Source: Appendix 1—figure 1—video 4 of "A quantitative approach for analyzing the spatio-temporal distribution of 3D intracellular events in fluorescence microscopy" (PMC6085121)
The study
The authors present QuantEv, software that measures where labelled membranes lie and move inside cells, and compares cells of different shapes or treatments. They apply it to Rab6- and Rab11-labelled membranes.

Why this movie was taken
It is an example from the Rab11 dataset. A human RPE1 cell is spread on a fibronectin micropattern that imposes a crossbow shape; no drug is listed for this video. Grey signal is fluorescently tagged Rab11, a marker of recycling membranes (Methods say Rab11a-GFP with Langerin-mCherry; the introduction says mCherry-Rab11). Live TIRF microscopy, which favours signal near the surface attached to the glass, 100x objective, 37 °C. Single panel. Frame interval is not stated; no clock or scale bar is visible in the frames supplied.

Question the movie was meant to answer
Where are Rab11-labelled membranes near the attached surface of a crossbow-shaped cell, and how do they move over time?

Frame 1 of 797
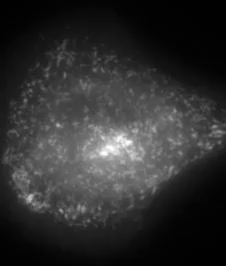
This RPE1 cell recycles its plasma membrane: endocytosed receptors and lipids pass through sorting endosomes, and those marked by Rab11 enter a recycling compartment, which in many cells gathers around the centrosome. From there, work in other cells shows Rab11-GTP recruiting effectors that link carriers to microtubule motors and to myosin V on cortical actin [PMC5021521], then helping tether them for fusion at the surface. The fibronectin crossbow fixes where the cell adheres, and so tends to orient its actin and microtubules. The movie therefore asks whether this imposed geometry also sets where Rab11 carriers gather and travel.

At the start, the cell is well spread, with a broad curved front tapering to a narrow rear whose extreme end lies outside the field, so "the tip" here means the last part of the rear that can be seen. Its Rab11 membranes fall into two populations. A dense central cluster is probably the pericentrosomal recycling compartment, although TIRF favours membrane near the glass, so its true depth and size are uncertain. Hundreds of small puncta and short tubules are scattered outward, and they are concentrated along the curved margin, at one front corner and in the tapered tip, as expected if carriers are delivered to or held at the adhesive edge. One frame cannot tell moving carriers from docked ones, or outward from inward traffic.

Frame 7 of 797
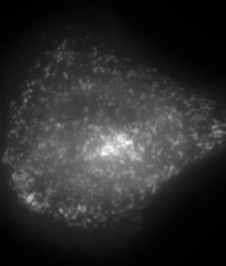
The Rab11 system keeps its overall layout over these six frame steps while individual membranes rearrange within it. The central recycling compartment stays in place, but its brightest patches change shape and break into finer spots, as expected of clustered vesicles and tubules that shift, bud or fuse; small movements in depth would look similar in TIRF.

At the periphery, many membranes stay put. The bright group at the front corner, the elongated elements in the tapered tip and a hooked tubule near the lower flank all persist, so this Rab11 pool includes carriers or endosomes that are probably held there, perhaps by tethers or by myosin V on cortical actin; in HeLa cells myosin Vb tethers peripheral endosomes in this way [PMC2533098]. Others are less stable: behind the front, a V-shaped pair of short tubules becomes a more compact cluster of spots. No long directed run or clear fusion event can be followed here. The signal dims by about 4%, equally in the compartment and in the cytoplasm between membranes, so this is a change in how the whole cell is recorded and not Rab11 leaving its membranes.

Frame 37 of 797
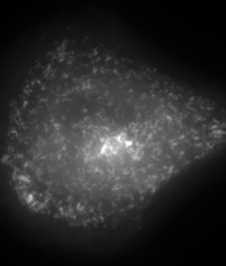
The central recycling compartment is reorganising while staying in place: its broad, mottled Rab11 signal resolves step by step into a few compact elements, a slanted bar, a bright peak and a separate spot toward the tapered rear, joined by a fainter arc. Because this builds over many frames, it is more than flicker. Tubules and vesicles are probably clustering, fusing or sliding along microtubules near the centrosome, although membrane moving closer to the glass would also sharpen it.

Behind the curved front, Rab11 membranes come to lie in a thin line running from an existing cluster, clearest late in the interval. This could be a stretched tubule or carriers sharing one track, probably a microtubule; its direction of travel cannot be read.

At the front corner the bright core stays put while membrane farther along the margin condenses into a short bar, so membrane can gather there locally without the core changing. The hooked tubule by the lower flank keeps its outline for most of the interval and then starts to break up from its upright arm. The elongated elements in the tip persist, so retention in this cell is long at some sites and intermediate at others.

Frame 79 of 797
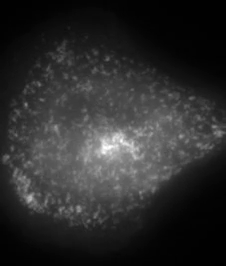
The recycling compartment keeps remodelling around a stable position, so the compact elements of the last interval were a passing arrangement. The separate Rab11 spot on its rear side first becomes linked to the central peak, then loses its prominence as the signal lengthens into a bent arm reaching the neighbouring membranes on the rear side. Tubules may be extending or joining there, or vesicles lining up along microtubules near the centrosome; TIRF cannot distinguish these from membrane shifting in depth.

At the bright front corner, Rab11 membranes spread out around the persistent core, gradually filling the gap to the next patch until a nearly continuous band follows the margin. The gap gains signal while the patch beside it loses some and the corner as a whole keeps the same share of the cell's Rab11. Membrane is therefore mostly being redistributed within the corner, probably along cortical actin, with no sign of net delivery; balanced arrival and loss would look the same.

Elsewhere, the thin line behind the front dissolves into scattered spots, fitting a transient tubule or shared track. The elongated elements in the tip last through most of the interval, then look more compact, so retention there still permits rearrangement.

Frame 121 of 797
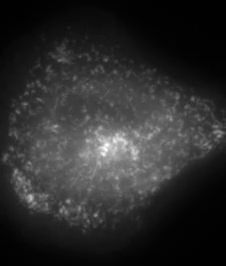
The recycling compartment now shows fine, straight extensions, the clearest sign so far that its membranes align along tracks radiating from the cell centre. Faint Rab11 lines appear on the side facing the lower flank, and by the end one thin process runs from just below the compartment toward that margin. It is probably a tubule drawn along a microtubule by motors, or several carriers in single file; its sharpening over the last frames suggests extension, but a tubule settling closer to the glass would look the same.

Within the compartment, the slanted bar rounds into a compact peak, then resolves into curled pieces, while the bent arm persists as an arch whose rear end brightens. Rab11 membrane is thus redistributed locally, without the compartment dispersing.

At the bright front corner the core again stays put, although neighbouring membranes regroup and the marginal band becomes patchier. Separate streaks are again visible in the tip, so their compaction was temporary.

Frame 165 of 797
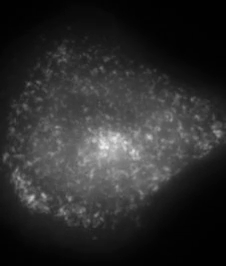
The recycling compartment loses its sharp peaks without leaving the cell centre: the curled pieces first consolidate into a bright cluster, then spread into a broader, mottled mass with the rear arm reduced to separate patches. Its membranes are probably being redistributed among neighbouring tubules and vesicles, although a shift away from the glass would also soften them. The fine process toward the lower flank fades early and does not lengthen further, so it was a short-lived tubule or file of carriers; a short curved element later appears nearby.

On the rear side, a Rab11 streak with a thin chain of spots leading toward the tip gathers into one compact spot. The streak loses its link to the chain after mid-interval, rounds up and brightens, then persists to the end. This looks like a tubule retracting or a file of carriers clustering, perhaps with fusion, into a single endosome; a streak turning end-on would look similar.

At the front corner the core persists while a second bright spot develops beside it, supporting local accumulation there. The tip's streaks merge again into a compact patch, so retained membranes keep regrouping.

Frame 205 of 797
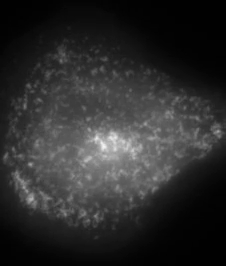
The recycling compartment condenses again at the same central site: its mottled Rab11 membranes gradually form a slanted bar on the front-facing side, while fainter material below draws out into a short, separate streak. This return to a bar-like arrangement supports repeated local regrouping of tubules and vesicles, probably along microtubules, although depth shifts in TIRF could contribute.

Between the compartment and lower flank, the short curved element rounds up into a compact spot, then lengthens and fades among small streaks. A tubule may have contracted and then stretched or fragmented, but a turning endosome could look similar; nothing shows that it fused with the surface.

The rear-side spot is lost, and short Rab11 streaks nearby lie roughly along the axis toward the tip, as expected of carriers or tubules on aligned tracks. At the front corner the core persists but its newer neighbour disperses, so that accumulation was temporary. The bright membrane at the tip also stays, reinforcing long retention at these two adhesive ends.

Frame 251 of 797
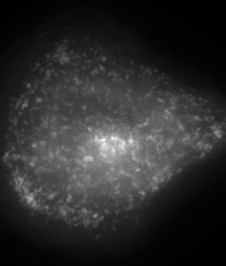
The recycling compartment reshapes while a membrane beside it matures into a discrete, stable element. The short streak on its lower-flank side loses its thin tail and gathers into a compact oval by mid-interval, then stays almost in place. A tubule probably retracted or its vesicles clustered and fused into one endosome; an element turning or settling nearer the glass could look similar. Within the compartment, the slanted bar breaks up, and Rab11 membrane becomes arranged as a ragged row along the upper-flank edge, with separate peaks above a more diffuse mass.

Between the compartment and the tip's upper flank, small Rab11 membranes intermittently line up, and a short bright element lies along this path at the end. This suggests a shared microtubule track, though direction remains unreadable.

Near the lower margin, a compact spot appears midway and persists to the end, fitting capture rather than immediate fusion. The front-corner core and tip cluster also remain, while the marginal band beside the core becomes more clumped.

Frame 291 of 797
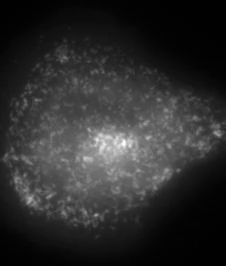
The recycling compartment redistributes its Rab11 membrane within the same central footprint: the row of peaks along its upper-flank edge loosens into a mesh, briefly shows curved ridges around dimmer gaps late on, then ends brightest on its rear side. Such looping is expected if tubules and vesicles keep rearranging in an interconnected or closely packed cluster, although depth shifts also alter the pattern.

The oval element beside it stays put but becomes more bar-like, so it is a retained endosome or tubule cluster that can still deform. Toward the lower flank, scattered membrane resolves late into a small ring. This is probably an endosome with Rab11 on its limiting membrane, or a curled tubule; a circle of separate vesicles could look similar.

A short rod just inside the front-corner core keeps its place and orientation, suggesting attachment to a cytoskeletal fibre rather than transport. The corner core, tip cluster and lower-margin spot also persist, while the alignment toward the tip's upper flank weakens, fitting transient track use.

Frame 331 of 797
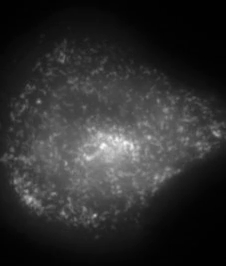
The recycling compartment becomes linked to the membrane element that had stayed beside it. The oval bar first keeps its place, then from mid-interval tilts and lengthens toward the compartment, until a bright arm reaches a compact central peak; by the end, this arm forms the lower side of a loop around a dimmer gap. Because the link builds stepwise, a tubule probably extended or joined the cluster, perhaps pulled along a microtubule. Vesicles lining up, or a connecting tubule settling nearer the glass, could look the same, so membrane continuity is unproven.

Toward the lower flank, the small ring breaks into separate spots, which favours a vesicle cluster or curled tubule over a stable, large endosome. The rod inside the front-corner core shortens into a compact spot without leaving its site, so the membrane stays held there while a stretched tubule relaxes or its vesicles bunch up. Behind the curved front, a short streak does the same, giving way to a compact spot that persists. The lower-margin spot brightens in place, and the corner core and tip cluster remain, confirming long-lived retention.

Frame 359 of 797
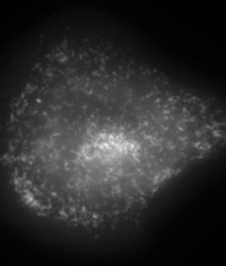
The membrane joined to the recycling compartment keeps its link but loses its straightness. The bright arm bends into a cup by mid-interval, rounds into a nearly closed ring, then dims and shrinks slightly. A tubule held straight by motor pull probably relaxed and curled; the smooth change of the whole outline favours connected membrane over independently moving vesicles, but closely packed vesicles remain possible. The central peak beside it lasts through most of this remodelling, then gives way to several finer spots, so Rab11 membrane again spreads out locally without leaving the cell centre.

On the front-facing side, a thin, bent Rab11 element keeps its angled shape for most of the interval and then weakens, fitting a tubule held along the cytoskeleton.

The lower-margin spot loses about a fifth of its brightness but stays in place. The cell around it dims far less, so bleaching cannot account for this; slow loss of Rab11 or retreat from the glass fits better than one abrupt fusion. The front-corner core persists and a separate smaller spot becomes distinct on its lower side. The tip cluster and the spot behind the front remain.

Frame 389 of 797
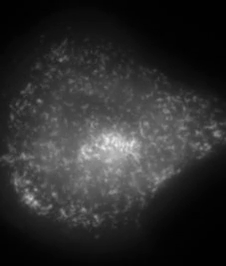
The ring attached to the recycling compartment proves short-lived: its outline opens within a few frames into a ragged, slanted row, and the Rab11 membrane then regathers as an upright patch at the compartment's front-facing end. A curled tubule may have unfolded or broken into vesicles, which weakens the earlier case for one continuous membrane; tilting relative to the glass could also open the ring. From the compartment's rear side, a thin line leads toward the lower flank in the first half and then fades.

At the front corner opposite the bright core, Rab11 membrane draws into a thin, straight line pointing at the margin. It is clear in the later part of the interval and lasts to the end, as expected of a tubule or a file of carriers on a microtubule reaching the adhesive edge, though its direction of travel is unreadable. Late on, a slender curved element also appears between the compartment and the tip, probably another tubule.

At the bright corner the smaller spot beside the core brightens while the core holds its place, so the retained membrane there is at least two structures. The tip cluster and the spot behind the front remain, the last of these dimmer, so peripheral retention continues while tubules form and dissolve around it.

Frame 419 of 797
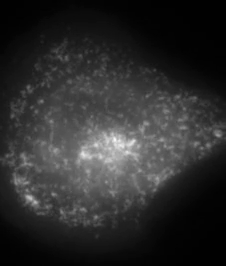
The recycling compartment concentrates Rab11 membrane at its front-facing end: the upright patch gathers by mid-interval into a compact peak low on that side, which then persists. Late on, a short slanted bar sharpens at the opposite, rear end. Tubules and vesicles have probably clustered at both ends, perhaps drawn together along microtubules, although membrane settling closer to the glass would also brighten them.

Behind the curved front, a thin straight line appears late, ending near a small cluster, and fits a new tubule or file of carriers on a microtubule, without revealing its direction. On the rear side of the lower flank, a slanted line that was already there keeps its place and sharpens, so not every line in this cell is brief; a tubule held along a stable microtubule or actin bundle could last like this. Meanwhile, the line at the opposite front corner breaks into spots and the slender curved element near the tip loses its shape, so these structures keep turning over.

At the bright front corner the core stays put, while membrane farther along the margin opens into a loop around a dim gap, probably by local regrouping. In the tip, the retained cluster becomes more rounded and brightest on its lower side, as expected of tightly packed vesicles.

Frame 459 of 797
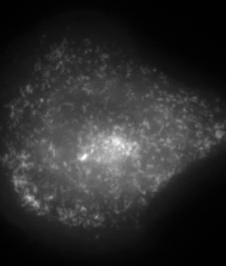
The recycling compartment packs Rab11 membrane into a discrete element at its front-facing end. The peak there first tapers to a point directed away from the cell centre, with a slanted ridge still joining it to the main mass. The ridge then fades while the element shortens and brightens into a compact rod that stays in place. A tubule was probably pulled outward along a microtubule, then contracted or separated from the cluster. Vesicles packing together are also possible, and settling closer to the glass could add to the brightness; nothing shows that the rod departs as a carrier. The rest of the compartment becomes more granular, with its separate arms less distinct.

The line behind the curved front lasts to about mid-interval and then fades, fitting a brief tubule or track use, whereas the one by the lower flank weakens but keeps its place. The front-corner core persists, but the nearby loop loses its clear outline. The tip's rounded spot becomes an irregular patch, which favours clustered membranes over one stable, large endosome.

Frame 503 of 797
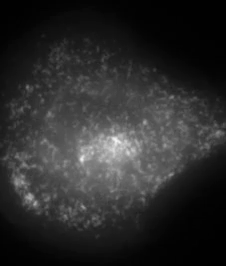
The recycling compartment rebuilds the membrane around its front-facing rod. The rod holds its place and slant through the first half of the interval, then shortens and turns more upright into a compact spot almost as bright as before, while Rab11 membrane beside it forms an arch leading back to the main mass. The rod therefore stayed beside its neighbours and probably rejoined them instead of leaving as a carrier, which weakens the earlier suggestion that it had separated; tilting relative to the glass could explain part of the shortening. Over the same later frames, a short slanted bar sharpens in the compartment's centre, another local regrouping.

Fine lines appear late between the compartment and the lower flank, and toward the front a short element becomes a longer, bent one. Both fit tubules or aligned carriers on microtubules, with direction still unreadable. Behind the curved front, the long-retained spot fades by nearly half without a sudden loss, while a new compact spot forms deeper in the cell, so retention sites change over time. The front-corner core stays put as two adjoining spots with a deepening gap between them, so it is probably a cluster of retained membranes and not one endosome. The tip cluster also persists.

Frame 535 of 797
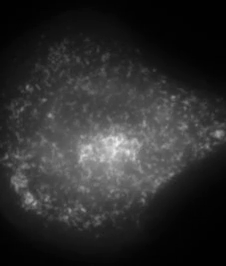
The recycling compartment spreads its Rab11 membrane from compact peaks into an open mesh without leaving the cell centre. The small bright spot at its front-facing end holds through the first half of the interval, then loses about a third of its brightness as the membrane around it becomes an angular loop. Over the later frames, the central bar gives way to branching ridges and a short arm develops on the rear side. Tubules and vesicles are probably loosening from tight clusters into a spread network, although changes in depth would also soften peaks; true membrane continuity is unproven.

As the spot weakens, a faint thin line briefly runs from it toward the lower margin, then breaks into pieces, probably a tubule drawn out along a microtubule or carriers in single file. The earlier fine lines toward the lower flank thin into fragments, and toward the front the bent element persists through most of the interval before breaking into spots. Retention at the adhesive ends continues: the front-corner core stays put, membranes farther along that margin gather into a denser patch, and the tip cluster tightens into a bright, rounded spot. That tightening suggests local packing or fusion, but no carrier can be seen arriving.

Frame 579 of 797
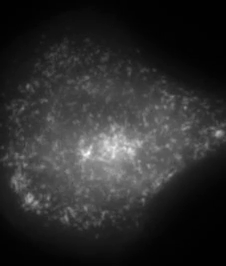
The recycling compartment reverses its recent loosening at two sites, drawing mesh back into compact linear elements. At its front-facing end, the angular loop collapses by mid-interval into a slanted bar, which then becomes a small fork with its brightest point at the base. In the centre, an upright rod sharpens over the same frames, holds its place, then breaks into shorter pieces. From the rear end, a narrow branch of Rab11 membrane reaches toward the tip's upper flank. Tubules or rows of vesicles are probably being pulled into line on microtubules and then released; membrane settling closer to the glass would also sharpen them. The front-facing end has now condensed and opened repeatedly, so it is probably a favoured site for clustering.

Behind the curved front, the compact spot that formed two intervals ago drops to about half its brightness and becomes ragged, without an abrupt flash, fitting dispersal or retreat from the glass better than a single fusion. The front-corner core and rounded tip spot persist, while the denser patch along the margin loosens, so that accumulation was temporary.

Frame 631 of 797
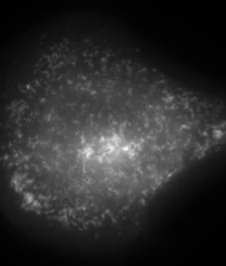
The front-facing end of the recycling compartment now becomes a hub for Rab11 membrane lines. As the fork rounds into a compact cluster, a thin, straight process appears below it, pointing toward the lower margin. It follows nearly the same path as the faint line seen there about a hundred frames earlier, and keeps its place and direction to the end, so both probably used one lasting track. By mid-interval a second, fainter line reaches toward the curved front, then fades, while a small spot on the upper-flank side gives way to a short upright streak. Lines converging here suggest microtubules radiating from or passing through this site, with tubules or files of carriers along them. The centrosome might therefore lie nearer this end than the main mass, but microtubules are unlabelled and traffic direction is unreadable.

The cluster itself loosens by the end, as Rab11 membrane on the compartment's rear side forms a bent arm and then a bright peak. No transfer between them can be followed, so this is probably separate local regrouping or a depth shift. The front-corner core and tip cluster stay put, independent of this central remodelling.

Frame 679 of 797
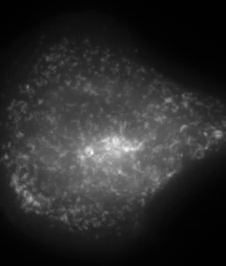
The front-facing cluster of the recycling compartment rearranges into a compact ring as its link toward the lower margin is lost. The thin Rab11 line below it first reaches farther toward that margin, then fades around mid-interval, so the tubule or file of carriers was temporary even if its track lasts longer, and the case for a lasting hub weakens. The cluster then opens around a dim centre and holds this ring shape to the end. It could be an endosome with Rab11 on its limiting membrane, a curled tubule, or vesicles packed around an unlabelled structure. In other cells, Rab11 recycling membranes localise to mother centriole appendages [PMC8933627], so the centrosome is a possible but untested candidate.

On the compartment's rear side, the bright peak draws out late into a bent arm toward the tip, probably a tubule extending or vesicles lining up along a microtubule, although a depth shift could contribute. The front-corner core and tip cluster keep their places, but both show dim gaps by the end, again fitting retained groups of membranes that rearrange locally.

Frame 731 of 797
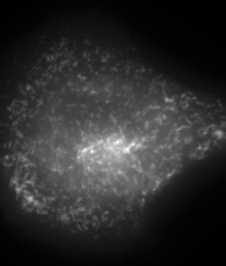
The recycling compartment loses its front-facing ring and ends with Rab11 membrane drawn into slanted rows at both ends. The ring opens within about ten frames into an elongated patch, flattens into a bar by mid-interval, then resolves into a row of spots leading back toward the main mass. This rapid opening favours a curled tubule or grouped vesicles over a stable endosome, and gives no support to a lasting Rab11 ring around the mother centriole.

On the rear side, the bent arm shortens into a compact peak, which then lengthens into a bar slanting toward the tip's upper flank. Membranes there were probably gathered and then pulled into line along microtubules, although settling closer to the glass could also sharpen them.

Toward the front, a thin curved element appears, lasts through mid-interval and fragments, another short-lived tubule or file of carriers. The front-corner core and tip cluster keep their places and look more compact, so their gaps were temporary.

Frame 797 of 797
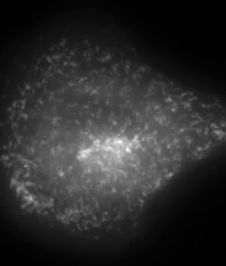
The recycling compartment ends the movie by gathering its front-facing Rab11 membrane into a denser mass. The row of spots there thickens by mid-interval into a slanted body and stays joined to the centre by a bright arch. At the rear end, the bar toward the tip bends into a V, then separates into a compact spot and a patch. Tubules and vesicles are probably regrouping along microtubules, although depth shifts could contribute.

Between the compartment and the bright front corner, the remains of the curved element gather by mid-interval and tighten into a spot that stays put, so a drawn-out tubule or file of carriers has probably clustered into a retained endosome. The tip cluster loosens into slanted streaks, while the front-corner core persists.

Across the movie, Rab11 membrane favours the cell centre and two adhesive ends, while tubules and alignments turn over around them. Membranes that can be followed move outward and inward about equally often and mostly stay close to where they were, so the layout is probably kept by retention and balanced exchange more than by one-way flow. This fits geometry-guided retention and transport, but one cell shape cannot prove it; faster carriers may have escaped tracking, and no surface fusion was identified.

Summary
Rab11 marks recycling membranes, which in other cells gather near the centrosome and send carriers along microtubules and cortical actin to the surface. From frame 1, this RPE1 cell keeps a dense central compartment, many scattered puncta and short tubules, and lasting clusters at one front corner and the tapered tip, whose extreme end lies outside the field.

The compartment stays central but keeps changing form: a mottled mass at 165, a ring-bearing cluster at 359, an open mesh at 535 and an arch with a dense front-facing mass at 797. It also lengthens by about a quarter toward the front by 459, while its rear edge hardly moves. Tubules and vesicles are probably regrouping along microtubules, although depth shifts also alter TIRF signal. Most thin lines around it form and dissolve (121, 389, 419, 631), fitting short-lived tubules or files of carriers. A few last: a slanted line by the lower flank stays for about 200 frames, and one path from the front-facing end is used twice (about 520 and 580 to 650).

The corner and tip clusters rearrange internally but keep their places, suggesting retention by actin, tethers or continual replacement. In HeLa cells, myosin Vb tethers peripheral endosomes in this way [PMC2533098]. The corner core is a pair of spots by 359 and ends with about a quarter less local contrast than at the start. The result is a steady layout built from membranes that turn over locally. Real times are unknown.

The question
The movie partly answers it. It shows location clearly: Rab11 membranes concentrate in the central compartment, along the curved margin, most strongly at one front corner, and in the tip, with smaller membranes between (1, 165, 359, 535, 797). Because TIRF favours membrane near the glass, this is not the whole-cell distribution.

Movement is mostly local. Membranes that can be followed typically shift by less than 1% of the visible cell length in 20 frames, and they go outward and inward equally often, so no net flow is seen. Carriers too fast to link from frame to frame would be missed. Transient lines suggest movement along tracks (121, 389, 631), but direction along them was not resolved, and few bright membranes vanish suddenly, so no surface fusion was identified. One cell, without a differently shaped comparison, cannot show that the crossbow sets this layout.

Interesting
The two front corners differ: one carries more than twice the punctate Rab11 signal of the other throughout. This could reflect local adhesion, actin or recycling demand. I am confident of the difference here, but not of its cause; the diffuse signal differs almost as much, so uneven illumination or contact could contribute. Averaging many cells, labelling paxillin and actin, and photobleaching the cluster would test asymmetry and retention versus exchange.

The compartment's front-facing end repeatedly condenses and reopens (459, 535, 631, 679, 797), perhaps because microtubules converge there; two lines along one path support a lasting track. I am fairly sure of the recurrence, but the mechanism is a guess. Labelling centrin and microtubules, then adding nocodazole, would test it.

A zone between the compartment and upper flank stays poor in bright Rab11 membranes (1 to 797). The nucleus might exclude them, or the membrane there might sit farther from the glass. Within it, one short curved element stays in place from about 205 to the end, slowly straightening, while membranes elsewhere turn over; it may be a tubule trapped beneath the nucleus. I am moderately sure of the pattern and unsure of its cause; a DNA label and confocal stacks would distinguish these.

